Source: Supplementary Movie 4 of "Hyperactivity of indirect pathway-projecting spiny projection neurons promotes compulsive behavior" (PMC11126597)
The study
The authors image and manipulate striatal output neurons in freely moving mice, comparing Sapap3-knockout mice, which groom compulsively, with wild-type littermates, and test the drug fluoxetine.

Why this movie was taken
It is an example recording from a baseline grooming session, before any drug, in one mouse described as WT. A retrograde Cre virus in the external globus pallidus (GPe) and Cre-dependent GCaMP6m in the central striatum restrict the calcium sensor to striatal neurons projecting to the GPe. GCaMP6m brightens when calcium rises. A head-mounted one-photon microscope films through a 500 µm GRIN lens. Upper left: raw fluorescence, grey. Upper right: signal extracted by CNMFe, software that isolates putative single neurons, in false colour (no colour key; yellow is probably high, dark blue low). The lower half is black in the frames checked. The session lasts about 40 min, played 8x; the printed clock appears to be in seconds. No scale bar or grooming marks are seen in those frames.

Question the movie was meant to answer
Can signals from individual GPe-projecting striatal neurons be seen and separated from background, and where and when do they change during the session?

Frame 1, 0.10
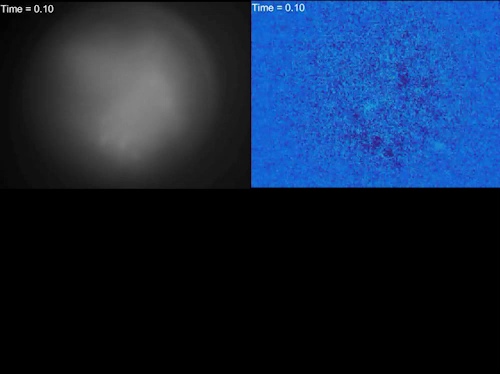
The cells here are striatal projection neurons that send GABAergic axons to the GPe. Cre taken up by their terminals there switched on GCaMP6m. They are probably a mixture: indirect-pathway, D2-type neurons end in the GPe, but in single-axon tracing in rats about 60% of striatal projection neurons ran on to the midbrain or entopeduncular nucleus and also branched in the GPe, against 37% projecting to the GPe alone (PMC10593790). Many direct-pathway cells could therefore be labelled too. In other work, striatal projection neurons rest strongly hyperpolarised and reach threshold through a small number of powerful cortical and thalamic inputs (PMC11057506). Spikes and the accompanying dendritic depolarisation let calcium in through voltage-gated channels, and GCaMP6m reports it as a transient lasting about a second or more. Their output inhibits GPe neurons, which helps shape whether an action such as grooming starts, continues or stops. This session asks which cells become active, and when, in a WT mouse before drug.

At this first moment the population looks quiet: no cell-sized region stands out strongly in the extracted signal, only a faint, diffuse rise near the centre. A few compact patches sit below their surroundings, two of them near small, faintly bright spots in the raw view. These are perhaps labelled cells at low calcium, or places where background was over-subtracted. The broad raw glow is probably out-of-focus cells and neuropil, so its brightness does not show that individual neurons are firing.

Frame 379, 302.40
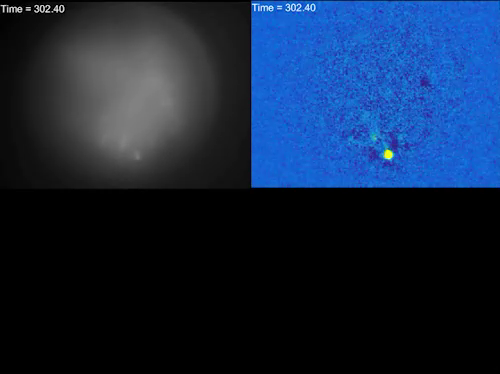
Individual GPe-projecting neurons show strong, brief calcium activity, in combinations that keep changing. At about 48 s roughly ten sites are elevated together, including a large, elongated and very bright cell at the side of the lower cluster, and nearly all have faded 5 s later. Shared rises follow at 91, 110 and 206–211 s, with near-silence at 62, 139 and 202 s, so the population alternates rather than quietening steadily. Shared cortical or thalamic input, possibly movement-related, probably depolarises many cells at once. The large cell is strong at 14, 48, 91, 130 and 250 s, and a flank cell bright at 48 s is bright again at 250 s, so the same neurons, or tight groups of them, are probably re-recruited with changing partners. At 302 s one compact cell near the lower edge dominates, matched by a raw spot; its site was also active at 29, 48, 91 and 259 s.

That cell lies where a dark patch sat at the start, and a new dip marks the flank cell active at 250 s, perhaps low calcium against each cell's own baseline. At 48 and 110 s, however, dark zones spread while the raw glow rises by about a tenth, so most of those are over-subtraction. Without behaviour marks no burst can be tied to grooming.

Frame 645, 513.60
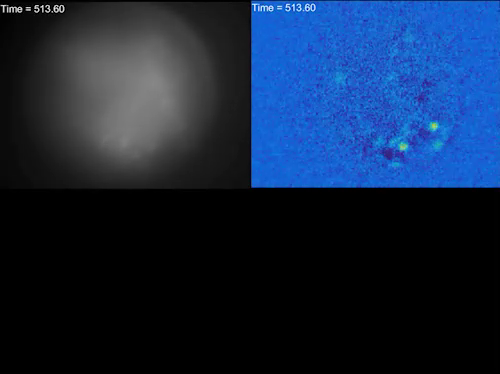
The GPe-projecting neurons keep taking turns, with several shared bursts between sparser moments. The 302 s cell is no longer strong by 307 s, but fires again at 317 s with three others. At 345 s the large elongated cell at the cluster's side is intense and matched by a raw spot. Groups of about six sites or more then rise at 365, 374 and 379 s with different leaders: three cells along one flank at 374 s, then a far-flank cell and an upper cell at 379 s. Activity is weak at 441 and 480 s, yet at 465 s about nine sites are elevated in a chain from the upper area down the flank to the lower cluster, and at 484 s three lower cells fire together. By 513 s two moderate signals remain. Shared cortical or thalamic input probably recruits these overlapping groups.

The flank cell that dipped at 302 s is active at 331 and 374 s, so it had not fallen silent for good. By 513 s, dips mark it, its neighbour and the 302 s cell, consistent with low calcium against each cell's own baseline, although over-subtraction could contribute. The raw glow rises about 7% at 379 s and falls back within 5 s, so some bursts come with a shared neuropil or background change. None is linked to behaviour.

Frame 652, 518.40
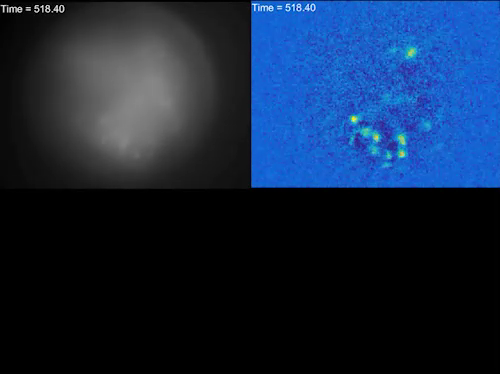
Within 4.8 s the GPe-projecting population switches from a few active neurons to a shared burst, with a largely different membership. At least eight compact sites are elevated: most lie close together near the lower edge of the labelled area, with one strong site far away on the opposite side. Several match small spots that have brightened in the raw view. Meanwhile, the two strong signals of 513 s have faded, a speed compatible with GCaMP6m decay once firing stops.

Common cortical or thalamic input probably depolarised this group. Some studies report that neighbouring striatal neurons activate together, but sparser labelling gave little evidence for compact clusters and blamed spurious nearby correlations on out-of-focus cells and neuropil (PMC11057506). The apparent clustering here could include such light; the tissue itself hardly moved.

Two adjacent lower sites that were dips at 513 s are now active, strengthening the view that those dips marked real cells at low calcium. A new dark zone wedged between active sites is harder to read and may be over-subtraction. Nothing shown links the burst to a behaviour.

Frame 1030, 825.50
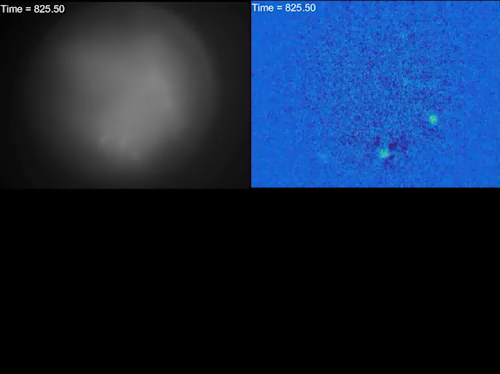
The GPe-projecting population drops out of its burst at once, then goes through a long run of new bursts separated by quiet. By 523 s the 518 s group has gone and, after one more brief group at 528 s, the population is nearly silent from 533 to 542 s. The lower cluster is active again from 557 to 571 s. At 576 s a flank cell leads a field-wide rise in which the raw glow brightens by about a tenth. The large elongated cell at the cluster's side leads a group at 657 s, pairs with the far-flank cell at 667 s and with an upper cell at 749 s, and joins at least seven sites at 768 s. Another group of at least seven, led by the far-flank cell, follows at 797 s. An elongated signal on one flank is strongest at 773 s. Weak moments at 624, 710 and 821 s separate such events, and by 825 s two moderate signals remain. Broad cortical or thalamic drive probably returns repeatedly, reaching overlapping sets of cells.

Two sites that dip at 672 s are strongly active at 720 s and both dip again at 773 s, which fits real cells swinging around their own baseline. At 576 s, though, dark zones spread while the raw glow brightens, so those are mostly over-subtraction. Behaviour is not shown.

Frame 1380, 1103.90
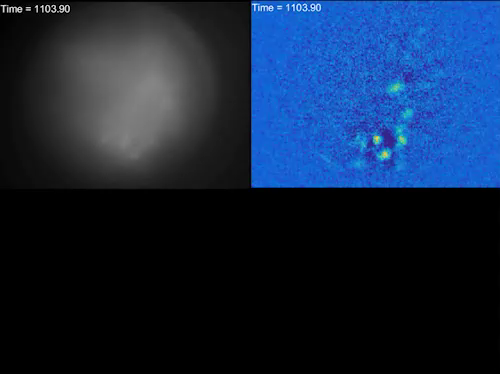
The GPe-projecting population has one of its longest quiet spells, then returns with strong, partly sustained activity. After about six sites are elevated at 845 s, only weak to moderate signals appear between 850 and 936 s, probably because shared cortical or thalamic drive is low. By 964 s several sites are elevated, led by one strong lower-cluster cell. From 988 to 1003 s the large elongated cell at the cluster's side stays elevated in four successive samples, with lower cells, the far-flank cell and then an upper cell joining in turn, each intense one matched by a raw spot. This run of about 15 s probably needs continued or renewed firing, because single GCaMP6m transients usually fade faster. Activity is weak at 1007 s. At least seven sites rise at 1036 s, and another group builds at 1099 and 1103 s, with two of its lower sites matched by raw spots.

The groups overlap only partly. Two sites weak at 964 s are strong at 1103 s, while the 964 s leader is no longer elevated, and one lower cell active at 825 s returns. Shared input probably recruits overlapping ensembles, with each cell's response depending on its own inputs and excitability.

The deep dark zone between three active sites at 1103 s is probably largely over-subtraction, so it is not evidence of inhibition. Behaviour remains unseen.

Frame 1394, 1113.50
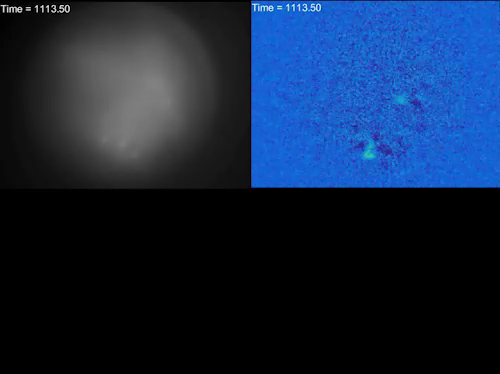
The shared activity of the GPe-projecting neurons winds down over about 10 s, and its members turn over as it fades. By 1108 s the isolated upper cell and the strong lower sites of 1103 s have dropped out. A cell further along the lower cluster now leads, with three weaker companions nearby, and the leader and two companions have raw spots of their own. By 1113 s only a moderate two-lobed signal, overlapping that leader and extending beyond it, and a faint distant one remain. Cortical or thalamic drive probably wanes while shifting from one subset of neighbours to another. Because each set fades within about 5 s, ordinary GCaMP6m decay after firing stops could account for the losses.

Brain motion cannot explain the turnover: the raw tissue moves by only about a seventh of a cell's apparent width from 1103 to 1108 s, whereas each new site lies about two-thirds of a width or more from the nearest old one. The 1108 s leader's site was also active at 730 and 998 s, as expected of a separate cell. Dark zones now cover the sites that were active at 1103 s. Over-subtraction beside the new active cells is a likelier cause than inhibition. Behaviour remains unseen.

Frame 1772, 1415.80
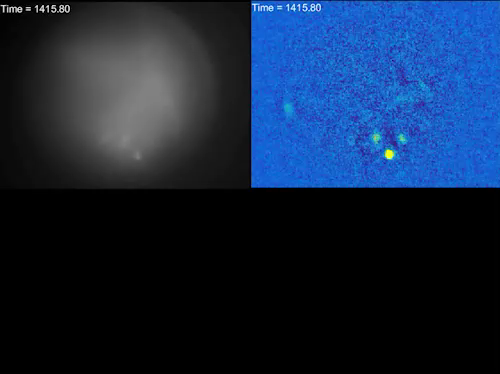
The GPe-projecting population moves between near-silence and some of its most intense shared activity. After the 1113 s fade, the far-flank cell and the large elongated cell at the cluster's side are both very strong at 1138 and 1142 s, and the large cell still is at 1147 s while the raw glow rises by about 9%. Only weak or moderate signals remain from 1152 to 1195 s. At 1219 s about six sites rise together, and lower-cluster cells lead from 1238 to 1248 s. The large cell returns at 1286 s with another glow rise. At 1329 s about six cells are intense at once, in an arc from the far flank through the lower cluster to the opposite flank, several matched by raw spots. Most have faded 5 s later. Broad cortical or thalamic drive probably recruits this group. After silence at 1406–1411 s, a very strong lower cell at 1415 s is joined by two weaker neighbours and a faint distant cell.

Those two neighbours were also a pair at 1267 and 1373 s, so the same two cells are probably re-recruited. The third cell was not elevated at 1267 s, when a dip lay close to its site, suggesting different inputs or excitability.

The leaders at 1367 and 1415 s sit less than a cell width apart. Tissue motion accounts for less than half of that, so they may be neighbours. Behaviour remains unseen.

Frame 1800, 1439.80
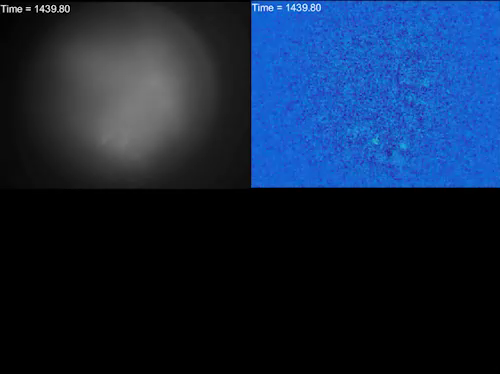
A tight group of GPe-projecting neurons in the lower cluster flares twice about 10 s apart, with near-silence between. The 1415 s leader has faded by 1420 s, when a different lower cell and one far up lead a loose set of weaker cells. By 1425 s several adjoining sites along one side of the cluster are very strong, matched by raw spots. Only a weak signal remains there at 1430 s. At 1435 s an overlapping two-lobed signal is strong again, and by 1439 s only two faint sites persist, near the 1415 s pair.

The loss and return suggest two separate bouts of firing, probably from renewed cortical or thalamic input to partly the same cells. Each flare fades within 5 s, compatible with GCaMP6m decay after firing stops.

Dips spread widely during both flares, when the raw glow also rises by about 6–8%, and largely vanish between them, so over-subtraction as the background brightens explains most better than inhibition. The raw tissue hardly shifts between the flares, while the second peaks about half a cell width from the first, so membership probably did change in part. Behaviour remains unseen.

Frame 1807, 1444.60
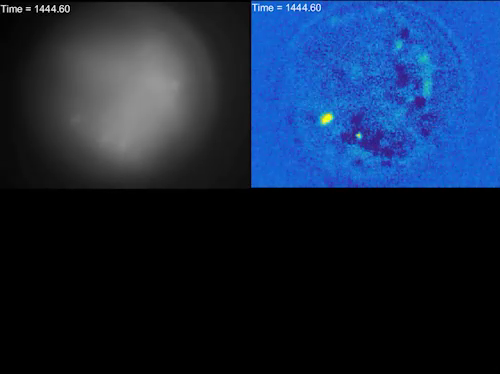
From near-silence, GPe-projecting neurons on both flanks become active within 4.8 s as the whole field brightens. A cell on the far flank, not elevated at 1439 s, is now very strong and matched by a raw spot. Its rise probably reflects a burst of spikes driven by its own cortical or thalamic inputs. One small site at the lower cluster's edge also stands out in the extracted signal, but no raw spot supports it.

On the opposite flank, a moderate band much longer than a cell body appears, with a raw spot near its lower end, so it may combine one or more active cells with neuropil.

The raw glow rises by about 15%, the largest such rise of the session so far. The rise is uneven, greatest on the opposite flank and around the far-flank cell, which suggests calcium in out-of-focus cells and neuropil; blood-related or focus changes could contribute, as in other one-photon recordings (PMC5871355). The lens rim emerges with it.

The broad dips across the cluster lie where the raw view has typically brightened too, so they are over-subtraction and do not show that its neurons were inhibited or failed to join. Behaviour remains unseen.

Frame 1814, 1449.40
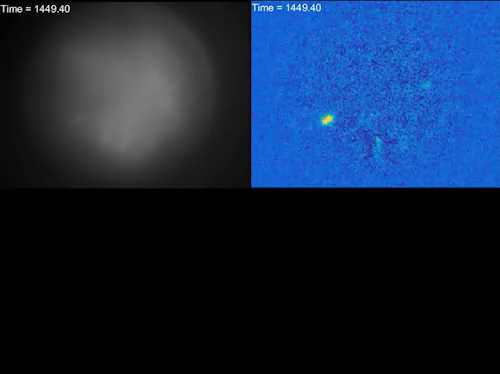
One GPe-projecting neuron stays active while most of the others fall quiet. The far-flank cell holds its position and remains strong, only slightly weaker after 4.8 s. GCaMP6m would probably have decayed further had firing stopped soon after 1444 s, so its cortical or thalamic inputs probably kept it firing or drove it again. The small strong site at the cluster's edge has gone, and only a weak streak appears nearby, perhaps a different cell or a process.

On the opposite flank, the long band shrinks to one faint compact site matching the earlier raw spot. This suggests a real cell there, with the rest of the band coming from neuropil or background.

The raw glow dims across the whole field as the lens rim and broad dips vanish. A passing background change therefore explains those dips better than inhibition. It could reflect shared neuropil calcium, but focus, blood-related absorption or illumination could also dim the field. Behaviour remains unseen.

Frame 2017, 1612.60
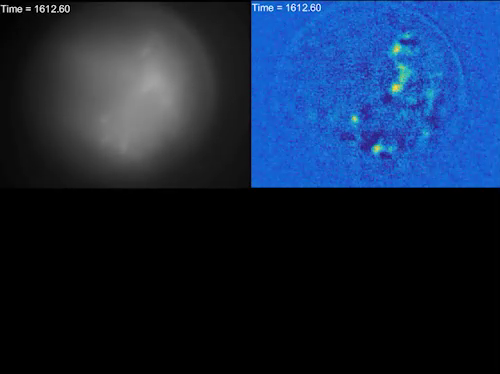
The GPe-projecting population runs through repeated bursts that end in a widespread shared rise. One lower-cluster cell is very strong at 1474 s and moderate at 1478 s, appears in a two-lobed signal at 1507 s and leads a strong trio at 1531 s, so it is probably re-recruited repeatedly with changing partners. The large elongated cell at the cluster's side leads at 1483 and 1526 s. About seven sites are elevated at 1502, 1555 and 1564 s, and about six at 1569 s, when the far-flank cell joins. Near-silence at 1493, 1560 and 1603 s separates these events. One member of the 1531 s trio is moderately active at 1583 s.

By 1612 s that member is stronger, another lower cell is active, and several upper sites join. The raw glow rises by about 8% across the field, but most in a patch several cells wide beneath the upper sites. Uneven brightening favours a real calcium rise in cells, dendrites and neuropil, probably from broad cortical or thalamic drive, over illumination alone.

The lens rim and deep dips return with the glow, as at 1444 s, so background change still contributes and the dips are poor evidence of inhibition. Behaviour remains unseen.

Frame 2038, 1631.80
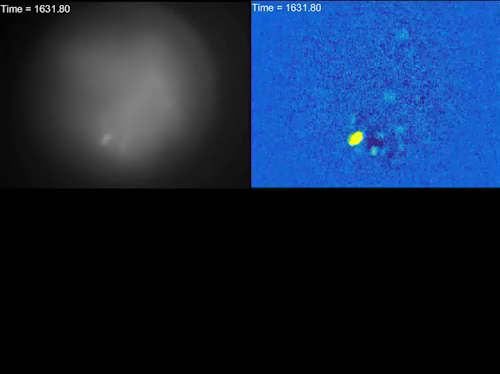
The shared rise among the GPe-projecting neurons collapses within 5 s, and activity narrows to one intensely active cell. By 1617 s the upper sites are only faint and the raw patch beneath them has faded too. This joint loss supports a local calcium rise in cells and neuropil there, although the whole glow dims and the lens rim vanishes, so a background change also contributed.

Not every cell follows the group: one at the lower cluster's edge is stronger at 1617 s, when a cell on the flank opposite the 1444 s far-flank neuron also lights up. Both are quiet by 1622 s.

The large elongated cell at the cluster's side, already strong at 1483, 1526 and 1564 s, is then moderately strong at 1622 s, weaker at 1627 s and by far the strongest at 1631 s, matched by a bright raw spot. Cortical or thalamic input probably drove it in two bouts, the second with more spikes. Its signal may include a proximal dendrite or an adjoining cell. The dark zone beside it is probably over-subtraction. Behaviour remains unseen.

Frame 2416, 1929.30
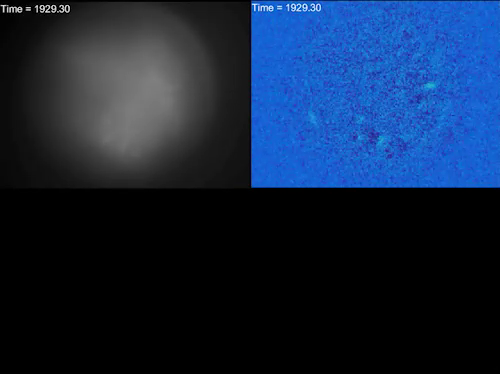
The GPe-projecting population keeps alternating between near-silence and shared bursts, in which the large 1631 s cell returns. That cell is still moderately strong at 1637–1642 s, fades by 1651 s, and is very strong again at 1762, 1848 and 1910 s. The population is nearly quiet at 1679 and 1795 s and weak at 1929 s. A flank cell leads at 1727 s and a different cell higher on that flank at 1780 s. At least eight sites are elevated at 1852 s and about seven at 1895 s, the latter running from the upper area down one flank to the lower cluster.

Sites recur in separate bouts: a lower-edge cell is strong at 1829 s, has dropped out by 1838 s, and returns at 1848 s and, beside a stronger neighbour, at 1881 s. The 1780 s leader is active again at 1872 s. Probably, cortical or thalamic input repeatedly recruits overlapping groups, with cells swapping between leading and minor roles.

The raw glow rises briefly by about 10% at 1665 s and 9% at 1852 s, unevenly and with spreading dark zones. Shared neuropil calcium or another background change therefore accompanies the larger events, and those dark zones are mostly over-subtraction. Behaviour remains unseen.

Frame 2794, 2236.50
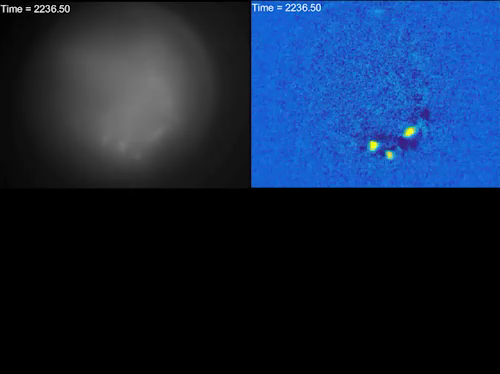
The GPe-projecting population alternates between weak activity and brief shared bursts, then three neurons in the lower cluster become strongly active together. The large elongated cell at the cluster's side is intense at 1943, 2045 and 2217 s. At least seven sites, led by the far-flank cell, are elevated at 1977 s, with near-silence by 1982 s. Only weak to moderate signals appear from 2002 to 2040 s. At 2116 s about nine sites rise in an arc from the far flank through the lower cluster to the opposite flank, while the raw glow rises by about 7%, and most are gone by 2122 s. A smaller group follows at 2174 s, then weak activity until 2213 s. At 2236 s all three intense signals match raw spots without a rise in the broad glow, which favours local spiking, probably driven by shared cortical or thalamic input, over a background change.

The lowest of the three was only moderately active at 2098 s, so one cell probably moves from a minor role to strong firing. A compact dip marks a flank site active at 2034, 2102 and 2222 s, consistent with low calcium against its own baseline. The broader dark zone between the active cells is more likely over-subtraction. Behaviour remains unseen.

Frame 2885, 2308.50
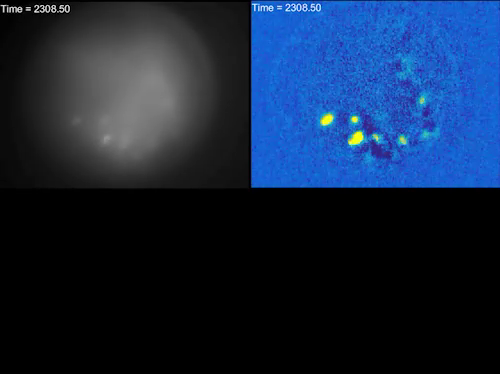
The trio of GPe-projecting neurons breaks up within 5 s as a new group forms around one of its members, and further bursts follow with different leaders. At 2241 s one of the three is still strong, but the far-flank cell now leads several other sites while the raw glow rises by about 8%. By 2246 s only faint signals remain. The far-flank cell is intense again at 2265 s with a glow rise of about 10%, greatest on the opposite flank. At 2270 s the trio's lowest cell is strong again, now paired with the large cell at the cluster's edge, so membership of one burst does not fix its next partners.

The edge cell, at the site that dominated at 1631 s, is quiet by 2280 s, strong again at 2284 s and weak by 2294 s, so it fires in separate bouts. At 2308 s it is the largest signal, joined by a very strong far-flank cell, a close neighbour and several weaker sites. The three strongest match raw spots, which favours real spiking, probably from shared cortical or thalamic input reaching cells of differing excitability.

The edge cell's enlarged signal may include a dendrite or an adjoining cell. A faint lens rim and a 5% glow rise accompany this burst, so the dark zones are poor evidence of inhibition. Behaviour remains unseen.

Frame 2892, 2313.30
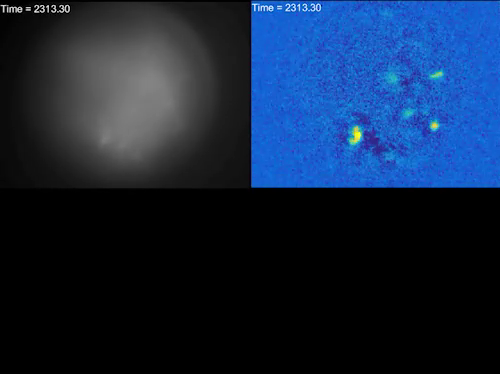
The larger group of GPe-projecting neurons breaks up within 4.8 s, leaving the edge cell as the main survivor while activity appears on the opposite flank. The far-flank cell, its spot in the raw view, and the edge cell's close neighbour are gone, and so are the weaker lower-cluster sites. The edge cell barely moves, so motion cannot explain these losses. They fit GCaMP6m decay after firing stopped, probably as shared cortical or thalamic drive waned.

The edge cell is weaker but still strong and visible in the raw view, so its inputs probably kept it firing longer. Its signal shrinks to a curved, lobed shape, which supports the earlier suggestion of an adjoining cell or dendrite.

Across the field, a compact cell and a short elongated signal are newly prominent, with two fainter sites nearer the centre, so different inputs probably drive them. A dark zone now partly covers a site active at 2308 s, so low calcium and over-subtraction both remain possible. Behaviour remains unseen.

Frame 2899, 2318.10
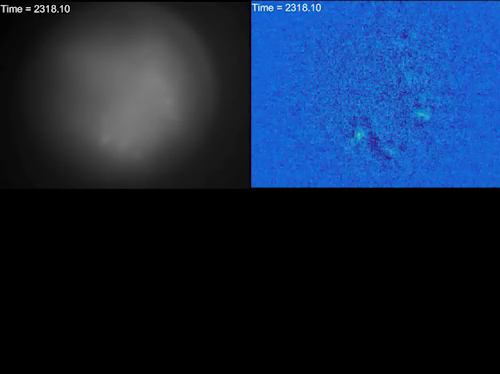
The GPe-projecting population falls nearly quiet within 4.8 s, as the edge cell's long bout ends and the opposite-flank cells drop out. The compact cell, the short elongated signal and the two fainter central sites are all gone, so their activity was brief. The edge cell keeps only a weak remnant at its main lobe, and its raw spot dims. Its firing has probably stopped or slowed as cortical or thalamic drive waned, leaving residual calcium and GCaMP6m signal.

One weak, elongated signal now lies between the lost compact cell and the nearer central site. The edge cell has barely moved and the broad glow is similar, so this is probably another cell or process, weakly active, rather than a shifted one.

The dark zone beside the edge cell persists, somewhat narrower, despite its neighbour's fading. Over-subtraction tied to that cell's brightness therefore cannot easily explain all of it; low calcium or a lingering background error remains possible. Behaviour remains unseen.

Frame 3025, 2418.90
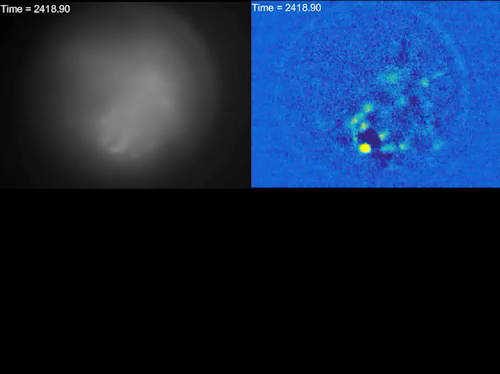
The GPe-projecting population is nearly quiet after the edge cell fades, has a few short bursts, then shows a widespread shared burst at 2418 s. The edge cell leaves only a faint remnant by 2332 s and is almost gone by 2351 s. The compact opposite-flank cell of 2313 s fires again at 2337 s and is moderately active at 2351 s beside a lower-cluster cell. At 2356 s that lower cell joins at least three other sites led by a strong lower-edge cell, with raw spots at the strongest. No site is strongly active from about 2381 to 2410 s.

At 2418 s about ten sites are elevated, led by one intense lower-cluster cell matched by a raw spot. The central cell active at 2399 s is among them; it was quiet in between, so it was re-recruited. The raw glow rises by about 4%, most in a band from the lower cluster upward, suggesting real calcium in cells and neuropil, probably from broad cortical or thalamic drive. The returning lens rim means background change contributes too.

The deep dark zone covers a cell that was active at 2351 s and again only 5 s earlier, and the raw view under the dark zones has mostly brightened, so over-subtraction beside such bright neighbours explains it better than inhibition. Behaviour remains unseen.

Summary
Striatal projection neurons labelled from their GPe terminals are probably a mixture: indirect-pathway cells end in the GPe, but most direct-pathway cells also branch there in other work (PMC10593790). Such neurons stay silent until powerful cortical and thalamic input depolarises them. Calcium then enters through voltage-gated channels and GCaMP6m brightens, while their GABA release inhibits GPe neurons. Here the population began quiet (0.10 s), then alternated near-silence with sparse activity and brief shared bursts throughout.

About ten sites were elevated at 48 and 2418 s, about nine at 465 and 2116 s, and about six intense cells in an arc at 1329 s. The quietest stretch ran from about 850 to 936 s. Bursts usually dissolved or reorganised within 5 s: a lower-cluster group flared at 1425 and 1435 s with near-silence between, and a widespread rise at 1612 s collapsed by 1617 s. Other moments belonged to few cells, such as three lower cells at 2236 s. The same sites returned with different partners, probably because inputs and excitability differ between cells. The inputs and behaviour were not recorded in the movie.

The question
The movie answers this largely for location and to within about 5 s for timing. Single-cell-sized signals can be separated from the diffuse glow: compact sites coincide with raw spots at 1103, 1444, 2236 and 2418 s, and the 2236 s trio appears without a rise in broad glow. Activity occurs across the labelled area, most often in the lower cluster. Sites recur at nearly fixed places, scattering by only about a tenth of a cell's apparent width, and raw tissue movement is small against a cell, so motion does not explain most changes of membership.

Separation is incomplete. Dark zones enlarge whenever the whole raw field brightens, as at 576, 1444 and 2265 s, and the raw view beneath them usually brightens rather than dims. Most are therefore over-subtracted background, not inhibited neurons; the same relation holds in the paper's A2a-Cre movie. Some signals may also combine cells and dendrites. No link to grooming is visible.

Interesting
1. Neurons change partners between bursts. The lowest cell of the 2236 s trio returned at 2270 s with the edge cell, and four lower sites at 1103 s gave way to neighbours by 1108 s while the tissue hardly moved. This could mean overlapping ensembles with flexible recruitment. I am fairly sure of the changes, less of their cause. Comparison with shuffled event times, aligned to behaviour, would test it.

2. One large cell at the side of the lower cluster fires strongly again and again, from 14 s to 2313 s, mostly in separate bouts. It stayed elevated for about 15 s at 988–1003 s, whereas only about one in eight strong signals was still clearly elevated 4.8 s later. This could reflect persistent input, higher excitability or two cells seen as one. I am fairly sure of the recurrence, but not its cause. Full-rate traces, then slice recordings with D1/D2 identification, would help.

3. The raw glow repeatedly rose by 5–15% for about one 4.8 s sample, unevenly and often with bursts (48, 1444, 1612, 2265 s). Shared calcium in dendrites, neuropil and out-of-focus cells could explain it, but blood-related or focus changes also could (PMC5871355). My confidence is moderate. Two-photon imaging with a calcium-insensitive reference fluorophore would separate these.

